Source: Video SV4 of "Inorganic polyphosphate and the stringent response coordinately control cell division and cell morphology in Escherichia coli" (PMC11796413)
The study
The authors compare wild-type E. coli with mutants that cannot make polyphosphate (ppk), the alarmone (p)ppGpp (relA, spoT), or both, and examine growth, cell shape and cell division by time-lapse and electron microscopy.

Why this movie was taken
It is the wild-type reference for the movies of mutants carrying the same division reporter. The strain is MG1655 (MJG2401), with no ppk, relA or spoT mutation, carrying a GFP-FtsZ fusion under the lac promoter, induced with 1 mM IPTG. Green is GFP, reporting the division protein FtsZ, which assembles into the Z-ring; grey is transmitted light (DIC). Live cells on an LB agarose pad at 37°C, single merged panel, 60× or 100× objective. The printed clock runs from 00:00 to 03:00, read here as hours:minutes because the cells grow and multiply; 19 frames, so about 10 min apart if evenly spaced. No scale bar is visible in the first and last frames.

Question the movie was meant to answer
Where in wild-type cells is the FtsZ signal found, and how does it change as the cells grow?

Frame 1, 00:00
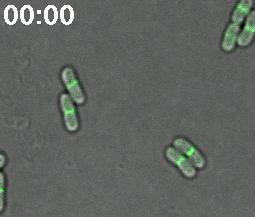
Wild-type E. coli divides by building a ring of FtsZ, a tubulin-like GTPase, on the inner face of the membrane at mid-cell. From other work, FtsZ polymers are tethered there by FtsA and ZipA, turn over within seconds, and treadmill around the cell to distribute septal wall synthesis. The Min system keeps rings from the poles and SlmA disfavours them over the nucleoid, so the ring normally forms between segregating chromosomes. GFP-FtsZ, made here from an IPTG-induced promoter, reports where FtsZ gathers. This strain can make both polyphosphate and (p)ppGpp, so it sets the normal pattern of ring placement and timing against which the mutants will be judged.

At the start, the cells are short, regular rods, mostly lying in pairs. These are probably sisters, though not newborn ones: in both central pairs, each cell already carries a single GFP-FtsZ band across its middle, over a weaker cytoplasmic signal from FtsZ outside the ring. Their outlines show little or no pinching at the bands, so these rings have probably assembled but not yet constricted far. One cell in the group at the upper edge has mostly diffuse signal and no clear band, consistent with a newborn between rings. The population is therefore not synchronized, though most cells appear committed to a mid-cell site.

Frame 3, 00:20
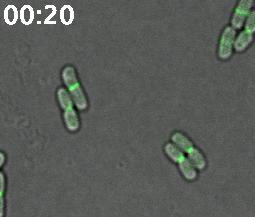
Most of the cells have moved from holding a ring to closing it. In both cells of the side-by-side pair and the lower cell of the other central pair, GFP-FtsZ has shrunk from a band across the cell to a short focus at a pinched waist, mostly in the second ten minutes. The ring is therefore getting smaller as the envelope folds inward, probably as FtsN-activated FtsW and FtsI build septal wall. No separation is evident in these three cells.

The partner in that central pair still has a sharp, full-width band with little pinching, so probable sisters can differ in when they constrict. In the upper group, one cell has gathered irregular signal into a clear band and its neighbour has constricted. The diffuse cell grew longer and briefly showed a central patch, but still has no stable ring. The central cells lengthened by roughly a fifth, so growth continues during constriction.

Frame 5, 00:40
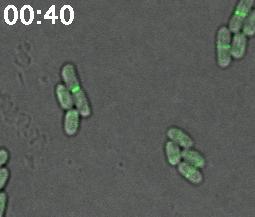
The constricting cells have finished dividing and released their FtsZ for reuse. In the side-by-side pair and the lower cell of the other pair, the waist foci were lost or reduced to faint traces at the new poles within ten minutes. The daughters now carry mostly diffuse GFP-FtsZ, as expected if ring polymers disassemble into a cytoplasmic pool both daughters inherit. The four daughters of the side-by-side pair have pivoted out of line, so the wall joining them has probably been cut by amidases. One has patchy signal near its middle, possibly an early ring, but not yet a clear band.

The late partner has kept its ring and lengthened by about a fifth. Its band has shortened by roughly a quarter at a slight waist, mostly in the second ten minutes, so constriction is under way only after its probable sister has divided. In the upper group, the diffuse cell assembled a mid-cell band in the first ten minutes and kept it, while its constricted neighbour split. Ring assembly thus followed elongation in this cell.

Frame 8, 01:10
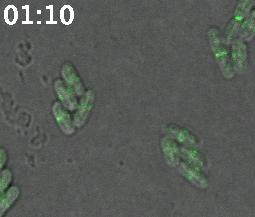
The late partner has now divided too, and the population is turning from releasing FtsZ to rebuilding rings. Its bright waist ring vanished within ten minutes, by 00:50, as a gap opened between two daughters with mostly diffuse GFP-FtsZ. One daughter then swung aside, showing that the septal wall had been cut.

In the same group, the older daughters of the earlier division have lengthened by roughly a third. One gathered an irregular mid-cell patch at 01:00, about thirty minutes after dividing, and its sister did so ten minutes later. These are probably FtsZ clusters condensing into rings. The side-by-side group's daughters also show mid-cell patches, but focus is softer there and rings cannot be confirmed.

In the upper group, one ring has shrunk to a bright focus, consistent with constriction. The cell that gained its band by 00:30 keeps it while elongating, so ring assembly precedes closure by at least forty minutes there.

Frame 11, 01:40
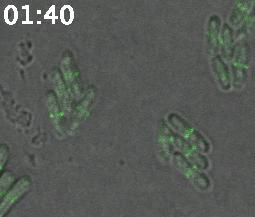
Most daughters are now rebuilding rings at mid-cell, while the older upper-group ring completes division. That elongated cell still had a band at 01:10, which tightened to a bright waist focus by 01:20 and dwindled by 01:30; by 01:40 two separate daughters carried mostly diffuse GFP-FtsZ. Its ring thus lasted about an hour from band to division. The neighbouring cell with the tight focus at 01:10 lost it by 01:20, and a daughter then slid alongside the group. The cell beside the elongated one gathered a mid-cell patch at 01:20, which became a bright band by 01:40.

In the side-by-side group, the uppermost cell lengthened markedly as its central patch sharpened into a band by 01:30, supporting the earlier reading of patches as forming rings. The other three have irregular signal across their middles; in the lowest it spans most of the cell width, so that ring is probably still forming. In the other central group, one cell has a band, and another has paired spots on opposite sides of mid-cell, as expected for a ring viewed in section, though focus has shifted. One sister remains mostly diffuse. Growth and FtsZ assembly therefore advance together, without synchrony.

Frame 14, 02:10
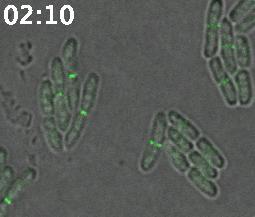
Most cells have now completed ring assembly, and many have gone on to close the ring and divide. In the side-by-side group, three neighbours carried broad bands at 01:50. These became compact, bright foci by 02:00, and by 02:10 six daughters had mostly diffuse GFP-FtsZ. Closure is therefore fast compared with assembly, as expected if the ring shrinks with the septum and its FtsZ then disperses. Their fourth relative had gathered mid-cell signal in the previous interval, but its ring appeared sharp and full-width only at 02:00, when focus there had improved. It has elongated but is not clearly pinched, so cells of similar age can differ in when they close the ring.

In the other central group all four cells had mid-cell rings by 02:00. One has since divided, while the others show shortened foci at different stages.

In the upper group the long-banded cell divided, and at least two cells rebuilt faint rings within about twenty to thirty minutes of dividing, while elongating. Each clear ring is single and near mid-cell.

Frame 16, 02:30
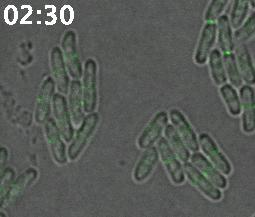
The cells are completing a second round of division, and the earliest daughters are already reassembling FtsZ. In the side-by-side group, the late relative's full-width ring collapsed to one bright focus at a pinched waist by 02:20. By 02:30 that focus was gone and the two daughters had swung apart. This cell divided twenty minutes after its relatives and about two hours after its own birth, having grown to roughly three times its newborn length. Its ring was sharp for only about twenty to thirty minutes, but FtsZ had been gathering at its middle since about 01:20. Its delay therefore probably lay between early FtsZ clustering and closure rather than in choosing the site.

The six older daughters lengthened, and several gathered diffuse GFP-FtsZ into mid-cell patches or faint bands, about twenty minutes after division.

The other central group lost its three foci by 02:20, leaving eight cells, some with faint mid-cell signal by 02:30. In the upper group, one cell divided and two bands tightened into bright foci at waists, while a lengthening neighbour built a faint ring. Placement remains single and central.

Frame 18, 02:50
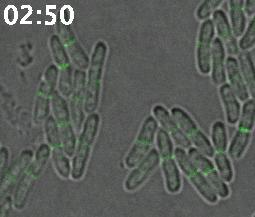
The cells in both central groups are in the ring-building phase together: they elongate and condense FtsZ at mid-cell without dividing. In the side-by-side group, the patches of the six older daughters have become bands or paired edge spots within forty minutes of birth. One pinches clearly at a narrowed band and another has a slight waist, so septal synthesis has probably begun. Of the late relative's two daughters, one has a band by 02:50, while its equally old sister remains diffuse; equal age does not fix when FtsZ condenses.

Most of the other central group now has mid-cell signal, brightest at one cell's waist, while some bands remain faint. Long cells there grew by roughly a third, yet show no extra rings, as expected if Min and nucleoid exclusion still favour one central site.

The upper group lost both waist foci by 02:40 as those cells divided. Its faint ring brightened and has shortened by about a third in ten minutes at a slight waist, so that cell is probably well into constriction.

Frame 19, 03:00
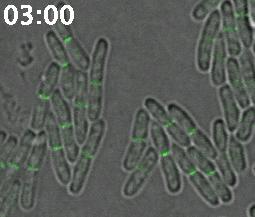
The cells are moving together from ring building to ring closure, and the third round of division has begun. In the side-by-side group, the clearly pinched cell lost its GFP-FtsZ at the waist, so its daughters have probably sealed, about fifty minutes after its birth. The previous cycle took a hundred minutes or more there, so these cells may have sped up as they adapted to the pad. Several relatives tightened broad, irregular bands into bright foci, some at pinched waists, and the diffuse late sister gained faint mid-cell signal.

All eight cells of the other central group now carry one mid-cell ring, most sharper than before. The upper-group cell with the compact bright ring divided into two mostly diffuse daughters, so the compact stage again ended in division within ten minutes.

Over three hours, these wild-type cells repeat one pattern: FtsZ is diffuse after birth, condenses centrally during elongation, narrows with the waist and disperses at division.

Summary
FtsZ gathers on the inner membrane at mid-cell and recruits the machinery that builds the septum. In these wild-type E. coli, all four central cells already carried mid-cell rings at 00:00. Three of those rings narrowed to waist foci by 00:20, and by 00:30 the cells had divided, leaving mostly diffuse GFP-FtsZ in the daughters. The late partner divided by 00:50. The daughters elongated and gathered central patches (01:00-01:40), which sharpened into rings by about 02:00. A second round of closure followed, mainly between 02:00 and 02:30, and each central pair had become eight cells by then. Rings re-formed from about 02:30 as the cells elongated. By 03:00 many rings had tightened again, and one cell in the side-by-side group had probably completed a third round. In the best-followed upper-group cell the ring lasted about an hour, while the bright, compact stage usually disappeared within ten to twenty minutes. That fits other work, in which a Z-ring waits for FtsN before constriction starts and persists until shortly before the daughters separate [PMC9426451]. Also from other work, Min and nucleoid exclusion restrict rings to this site; neither was imaged here.

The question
FtsZ is diffuse in young cells, forms one ring near mid-cell during elongation, shortens as the waist pinches, and disperses at division. The movie answers this clearly for location and order. The best frames are 00:00 (bands), 00:20 (waist foci), 00:40 (diffuse daughters), 02:00-02:10 (foci, then dispersal), 02:30 (waist foci beside diffuse or faintly banded cells) and 03:00 (single central rings). I saw no clear polar or multiple rings. Timing is answered only partly: frames are ten minutes apart, focus drifts around 01:10-01:50, which blurs when second-round rings formed, and few cells are followed. The hours:minutes reading is supported by a companion movie whose clock advances ten minutes per frame and is described as imaged every ten minutes. Brightness should not be compared across the movie, because the cell-body GFP signal falls to less than half, from dilution, bleaching, focus or a mixture. Without mutants, it shows nothing about polyphosphate or (p)ppGpp.

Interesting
1. Cells became longer across generations: in the side-by-side group, cells born at 02:10 were about half as long again as those born at 00:30. They may be adjusting to rich medium, or the fusion may delay division. The lengthening is clear, the cause uncertain. Untagged and uninduced cells, pre-grown in log phase, would separate these.

2. Probable sisters differed by about twenty minutes in division, and equally old daughters differed in ring assembly or closure. Unequal FtsZ inheritance, birth length or chromosome state could explain this. I am confident of the lag, but not its source. Faster imaging with a nucleoid marker, measuring birth length and inherited GFP, would test it.

3. The first full cycle took roughly 90 to 120 minutes in the two central groups, far slower than usual for LB at 37°C, and one later cycle took about fifty. Elongation also sped up, from about a fifth in twenty minutes at the start to about a third near the end, which favours recovery from lag. In a companion movie, ppk relA cells with an FtsZ-GFP reporter on LB divided about every 30 to 35 minutes, so an FtsZ-GFP reporter need not slow the cycle this much, though genotype differs. Light stress or FtsZ overproduction remain possible. Confidence is moderate, as few cells were followed. Varying light dose, IPTG and preculture while tracking many lineages would test this.

